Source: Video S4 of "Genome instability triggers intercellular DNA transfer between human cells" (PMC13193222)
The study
The authors induce genome instability in cultured human cells, which puts nuclear DNA into the cytoplasm as micronuclei or fragments, and ask whether this has consequences for neighbouring cells.

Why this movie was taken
Cells were filmed while immobilised. hTERT-immortalised human retinal pigment epithelial (RPE-1) cells were pre-labelled for 2 h with SiR-DNA, a dye for double-stranded DNA (red), over a transmitted-light (DIC) image (grey). CENP-E and Mps1 inhibitors, which cause chromosome segregation errors, and cytochalasin D (5 µM), which blocks actin polymerisation and cell migration, were added just before imaging. Treated cells constrict; the paper calls the thin connections between cells nanotubes. Single panel, 20x objective, maximum projection of z-sections, one image every 5 min, printed clock 0 to 300 min. Scale bar probably 25 µm (from the matching figure).

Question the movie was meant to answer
In immobilised cells, how do the DNA-labelled material and the connections between cells behave over time?

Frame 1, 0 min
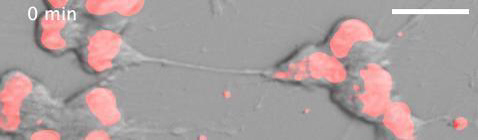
RPE-1 cells normally spread flat and crawl on actin, and each keeps its DNA in one nucleus. In mitosis, the kinesin CENP-E brings chromosomes to the spindle equator and Mps1 kinase delays anaphase until they are attached. With both inhibited, cells divide with misplaced chromosomes, and those left behind typically form micronuclei. Cytochalasin D removes the actin needed for migration, so the movie can ask whether cytoplasmic DNA moves between cells that stay put, perhaps along the nanotubes joining them.

The cells have already drawn in to compact bodies, and many nuclei are lobed or indented. A nanotube roughly 40 µm long joins two cells. It may be a strand left as they retracted, but its origin is not visible here. The cell on the right holds a main nucleus plus several small SiR-DNA-positive bodies, probably micronuclei or fragments, crowded into its tapered end, the foremost at the mouth of the tube. Its partner shows one compact nucleus and no obvious extra bodies, and the tube itself carries no detectable DNA. That makes the pair a possible donor and recipient. Because the inhibitors were added just before imaging, such advanced abnormalities suggest that clock zero comes well after drug addition. Other DNA-positive specks lie outside the cell bodies, one beside a thin process; they could be shed fragments or debris.

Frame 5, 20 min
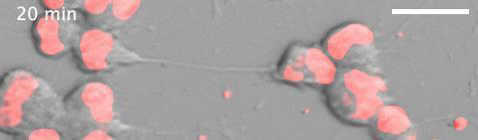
The cells keep rounding up while staying joined, so blocking actin assembly stops them crawling but does not freeze their shape. The possible donor loses its taper: its cytoplasm draws back from the mouth of the nanotube over roughly 10 to 20 min, leaving a blunt body from which the tube emerges abruptly. Its small SiR-DNA-positive bodies go with it and end up clustered beside the main nucleus. They look fewer, but in a projection of a thickening cell this may be overlap rather than fusion.

The tube stays intact and looks thinner and straighter, as expected if the cells drawing back put it under tension. No DNA-positive body has clearly entered it, so being at the mouth at time zero did not lead to immediate transfer.

The nucleus of the cell below the donor becomes more deeply notched, probably because it is deformed or turning as the cell rounds. The specks outside the cells mostly stay put, as expected for material stuck to the substrate.

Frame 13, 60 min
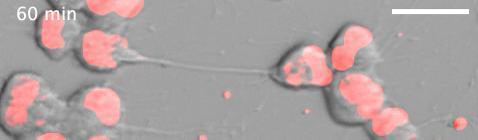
The partner cell, not the presumed donor, now brings DNA to the nanotube. Between 25 and 35 min its compact nucleus spreads into irregular lobes facing the tube, and by 30 min a small SiR-DNA-positive body lies in the cone at the tube mouth. It creeps forward there until 55 min, then dims at 60 min to a faint trace, still at the mouth, while a lobe of the nucleus reaches into the cone behind it. The body has probably thinned or turned in the neck rather than retreated; no labelled body is seen crossing the tube. Its source is probably this cell's own lobed nucleus or a previously hidden fragment, so my donor and recipient labels were premature: either cell could donate.

The right-hand cell keeps its fragments beside its main nucleus, with shifting unlabelled gaps. The neighbour above develops a waisted nucleus, while the notched nucleus below becomes smoother, favouring reversible deformation or rotation. The tube persists, so immobilised cells can still move DNA internally without crawling, although what drives this is not visible.

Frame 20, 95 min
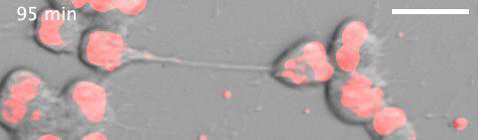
The left-hand cell now pushes DNA into the nanotube, the first clear entry in this movie. The small SiR-DNA-positive body that had dimmed at 60 min is distinct again at the tube mouth from 65 to 70 min, so it has probably waited there throughout. It lingers until about 85 min, looks drawn out along the tube axis over roughly 4 µm at 90 min, and by 95 min a fainter speck lies farther in, roughly a third of the way across. The body may have stretched and shed a piece, or a second fragment may have followed the same route. The long wait suggests that the narrow neck is the slow step. Actin-driven crawling is unlikely to power this; microtubule motors or cytoplasm squeezed out by the constricting cell are possible drivers.

The same cell's lobes draw back into a more compact nucleus, so the body is now distinct from the main DNA mass. The right-hand cell keeps its fragments, making the left-hand cell the likelier donor. No labelled body has reached the far end, so transfer is not yet shown. Below the right-hand cell, the neighbour's nucleus becomes ragged again, and at 90 min a thin DNA-positive link joins it to the waisted nucleus above. This could be overlapping lobes or a true bridge.

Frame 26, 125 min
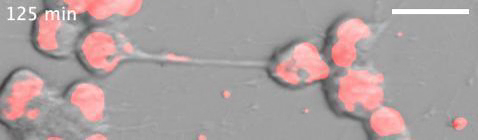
The left-hand cell now delivers a sizeable SiR-DNA-positive body into the nanotube itself. From 100 to 120 min the body barely leaves the mouth, sometimes drawn out with a faint strand ahead of it. Between 120 and 125 min it clears the cone and sits, elongated along the tube, about a third of the way across, having moved roughly 7 µm in one interval. The faint speck at 95 min was therefore probably its thin leading end, and its full entry comes only now.

A long stall then a jump supports the narrow neck as the slow step, with the body squeezing to fit. Such stop-and-go fits motor pulling or pressure from the constricting cell; neither is distinguished here.

More DNA gathers behind: small bodies appear beside the same cell's nucleus, which becomes notched facing the tube, so this nucleus is their likely source. The right-hand cell's DNA closes around a shrinking unlabelled gap and sends nothing into the tube. Nothing has reached it either, so transfer remains incomplete.

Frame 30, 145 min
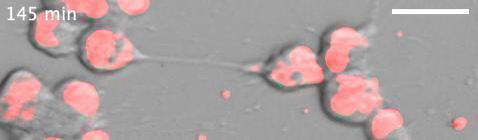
The DNA-positive body now travels the length of the nanotube and reaches the mouth of the right-hand cell, so the left-hand cell is confirmed as its donor. Once past the neck, it covers roughly 25 µm in 20 min, at about 1 to 2 µm per min, then slows over the last 5 min. It leads with a thin strand at 130 and 135 min, then becomes compact.

A local swelling of the tube travels with the body, while the tube behind it thins abruptly. The cargo therefore seems to move in a packet of cytoplasm, perhaps pushed along as the stretched tube narrows behind it. The two cell bodies also draw about 3 µm closer in these 20 min, after little change in the previous half hour, as expected if the tube is under tension. The pace is below even the top speed of roughly 5 µm per min measured for mitochondria in other nanotubes [PMC4572865], though a bulky load could slow motors.

The donor's remaining fragments are drawn back against its nucleus as its cone shortens, so none follows. The body still sits in a small cone outside the recipient's main cell body, separate from its nucleus, so entry remains to be shown.

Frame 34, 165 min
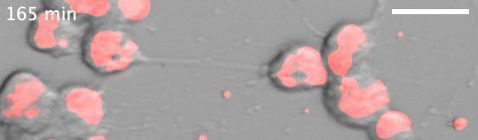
The right-hand cell most likely completes the transfer by taking the DNA-positive body into its own cytoplasm. At 150 min only a faint trace of it remains, about 3 µm farther on at the base of the recipient's cone. At 155 min the recipient's own DNA reaches out close to that place, and from 160 min nothing labelled is left in the cone. No body reappears in the nanotube, so slipping back is unlikely. The body cannot be picked out inside, probably because it overlaps the recipient's irregular DNA in projection; fusion with that nucleus is not shown. The cone then shortens until the tube meets a blunt cell edge by 165 min, as the cell draws back 1 to 2 µm. Most of this comes after the body has gone, so cone retraction is at most a partial cause of uptake.

The nanotube persists, so delivery does not require it to break. The donor keeps DNA facing its mouth, but nothing follows.

Next to the donor, on the side away from the tube, a neighbour shows a small DNA-positive body beside its nucleus. On the far side of the recipient, two neighbours' nuclei become waisted and deeply notched and again seem to touch. Crowding or overlap is the simplest reading, but a bridge through shared cytoplasm is possible.

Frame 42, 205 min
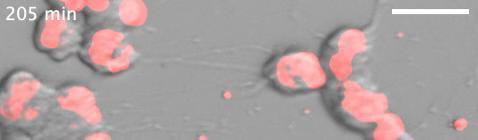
The connection starts to come apart into two strands, and no further DNA-positive body enters it. Most of its thinning came as the cargo packet passed; its middle and recipient end now keep much the same contrast, and only the stretch beside the donor fades further, from about 190 min. Cytoplasm there is probably draining into the rounding donor, leaving a narrow membrane strand. It is still just traceable at 205 min, so parting is not shown. A second, beaded strand runs from the main one to the recipient's upper edge. The point where they join slides roughly 9 µm toward the donor during this interval, as if two retraction fibres that had lain together were unzipping.

The donor loses its remaining cone, and its DNA opens into a C-shape facing the former tube mouth, yet its fragments stay inside. The neck has probably become too narrow for another body.

The recipient sends nothing back. Clefts nearly divide its DNA at 170 to 180 min, then partly close, so it is still reshaping. The delivered DNA cannot be told apart from its own, leaving its fate unresolved.

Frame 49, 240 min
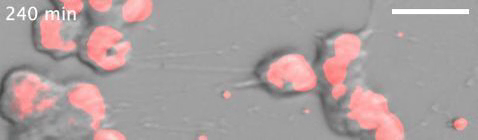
The recipient loses one strand, reshapes around the others, and sends no visible DNA back. The beaded side strand finishes separating from the main one and lets go of the recipient at about 210 to 215 min. Its free end then draws back toward the donor, leaving it several µm short of the recipient by 240 min. It was probably a retraction fibre rooted on the donor's side.

The recipient's blunt edge draws into a point by 210 to 220 min, with a lobe of DNA at the tube mouth. At 215 min that lobe is almost separate, then it merges with the main mass, in projection at least. From about 220 min the cell shifts about 3 µm toward the donor, and a lower strand stands out more clearly. Tension in the remaining strands is a likely cause, since crawling is blocked and the released one can no longer pull. The main strand remains faint but traceable, so complete breakage is not shown.

The donor's DNA closes into a notched ring and its fragments stay inside.

Beyond the recipient, a small DNA-positive body separates from the lower neighbour's nucleus at 220 min, meets it again at 225 min, and lies against the upper nucleus by 240 min. Direct transfer is possible, but the cell boundary is unclear, so both nuclei could share cytoplasm.

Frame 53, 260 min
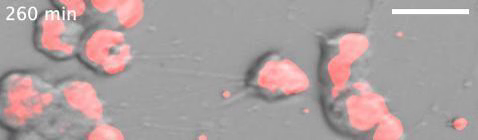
The recipient keeps moving toward the donor, probably drawn by its remaining strands, and its cell body separates from the neighbours behind it. It shifts about 3 µm further, at the same pace as in the previous 20 min, and its rear edge, pressed against those neighbours at 240 min, leaves a clear gap by 260 min. The main strand stays straight and faintly traceable, and the lower strand swings steeper, as if its far end were anchored. The released side strand meanwhile shortens by roughly 12 µm toward the donor, so these fibres can still retract while actin assembly is blocked. Tension in the attached strands, together with release from the neighbours, explains the recipient's movement better than crawling does.

The recipient's DNA stays in one mass and its cleft narrows, then partly reopens. The donor keeps its notched ring, and no DNA enters the strand either way.

Among the neighbours, the small body stays at the tip of the upper nucleus, which tapers by 260 min. A separate small lobe appears beside the lower nucleus, probably from that nucleus. Transfer between these two remains unproven.

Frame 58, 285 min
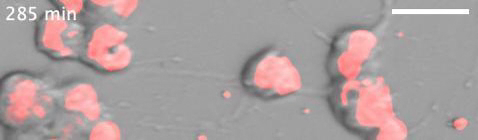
The separating cells reveal another connection: as the recipient moves about 2 µm further toward the donor and its former neighbours draw back, a thin strand becomes visible across the widening gap by 270 to 275 min. Their bodies have separated, but they stay linked. The strand was probably drawn out from their old contact, which shows how retraction can make such connections without crawling; whether it is open inside is unknown, and no DNA enters it. On the opposite side, the lower strand meets the main one at 270 min and then fades, and the recipient's pointed front rounds off by 285 min, so that attachment may have loosened. The released side strand shortens a further 7 µm or so toward the donor.

Between the neighbours, DNA at the tip of the upper nucleus joins the lower nucleus in projection, separates at 275 min, then extends into a hook. A notch in the cell outline now lies level with that tip, placing the hook probably in the lower cell. This weakens the case for transfer. The donor's DNA ring stays notched toward the tube, but nothing leaves.

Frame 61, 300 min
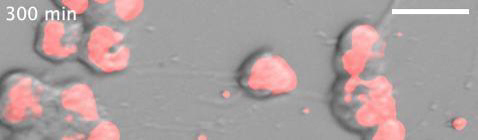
The neighbours beyond the recipient keep remodelling their DNA, while the original donor and recipient end the movie with no second transfer. In the lower neighbour, the hook breaks into patches at 290 min. By 300 min a thin arch links it to that cell's main nucleus, strengthening the view that it belongs there. The upper nucleus's narrowed tip also meets the hook at the notch between the cells. This could be overlap or a DNA bridge through shared cytoplasm, perhaps because cytochalasin D blocks cytokinesis, but no division is seen. The upper nucleus also extends a side arm from 295 min, probably another protruding lobe.

The recipient shifts roughly 1.5 µm toward the donor, mainly in the last 5 min, and its DNA becomes smoother. The rear strand still spans the gap to the neighbours at 300 min, so the recipient ends tethered on both sides, while the main strand is only faintly traceable. Over the movie, one DNA-positive body reached the recipient without cell crawling; its uptake is likely, but its fate inside remains unresolved.

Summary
RPE-1 cells that have lost actin assembly draw in to compact bodies but stay joined by thin nanotubes, while their inhibitor-treated nuclei become lobed and shed or expose small SiR-DNA-positive bodies. At 0 min the right-hand cell held the most fragments at its end of a roughly 40 µm tube, but its partner became the donor. The donor's DNA spread toward the tube at 25 to 35 min, and from 30 min a body waited at the narrow mouth, with a leading speck inside by 95 min. It cleared the neck at 120 to 125 min, travelled at about 1 to 2 µm per min with a local swelling, and reached the recipient's mouth by 145 min. A faint trace remained in the recipient's cone at 150 min and none by 160 min, so it most likely entered. No second body followed. The tube thinned abruptly as the cargo passed, then faded further beside the donor from about 190 min. A side strand unzipped from it, let go of the recipient at about 210 to 215 min and retracted toward the donor. From 220 min the recipient shifted toward the donor, its body separating from neighbours to which a thin strand still tied it, while nuclei kept reshaping to 300 min.

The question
The movie answers partly. In cells that do not crawl, a DNA-labelled body can leave one cell and travel through a nanotube to another: 95 min shows early entry, 125 min full entry and 145 min arrival. Uptake by 150 to 160 min is inferred, because the body merges with the recipient's DNA in projection; its fate is unknown. The connection outlasts delivery but is only faintly traceable at 240 and 300 min. This is one event, without an untreated comparison, so its frequency and dependence on the inhibitors remain open. The transport force is unseen. This tube's formation was not filmed, but in a companion film from the same study of cytochalasin D-treated cells, spread cells draw apart and leave such tubes within about an hour. In several other cell types, blocking actin assembly reduces nanotube numbers [PMC13237313], so a tube left by retraction is more likely here than one newly grown.

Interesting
1. The fragment-rich cell sent nothing, whereas its partner delivered DNA after its nucleus lobed toward the tube. Cargo may come from nuclear protrusions, and access to the neck may matter more than fragment number. I am moderately sure. Labelled lamin and a nuclear-import reporter would show whether the cargo buds from the nucleus or is a micronucleus, and whether its envelope is intact.

2. The body waited about 90 min at the neck, then moved with a tube swelling that thinned behind it, while the two cell bodies drew about 3 µm closer. This suggests a cytoplasmic packet pushed by pressure or tension, or a bulky load pulled by motors. The motion is clear, the mechanism a guess. Acute nocodazole or dynein inhibition, compared with osmotic changes, could separate these.

3. The recipient moved roughly 9 µm toward the donor after 205 min, despite blocked actin assembly. The side strand had already let go, so it cannot have pulled; tension in the remaining strands is likely, though release from its neighbours may contribute. Laser-cutting individual strands should make it stop or recoil if they pull it.

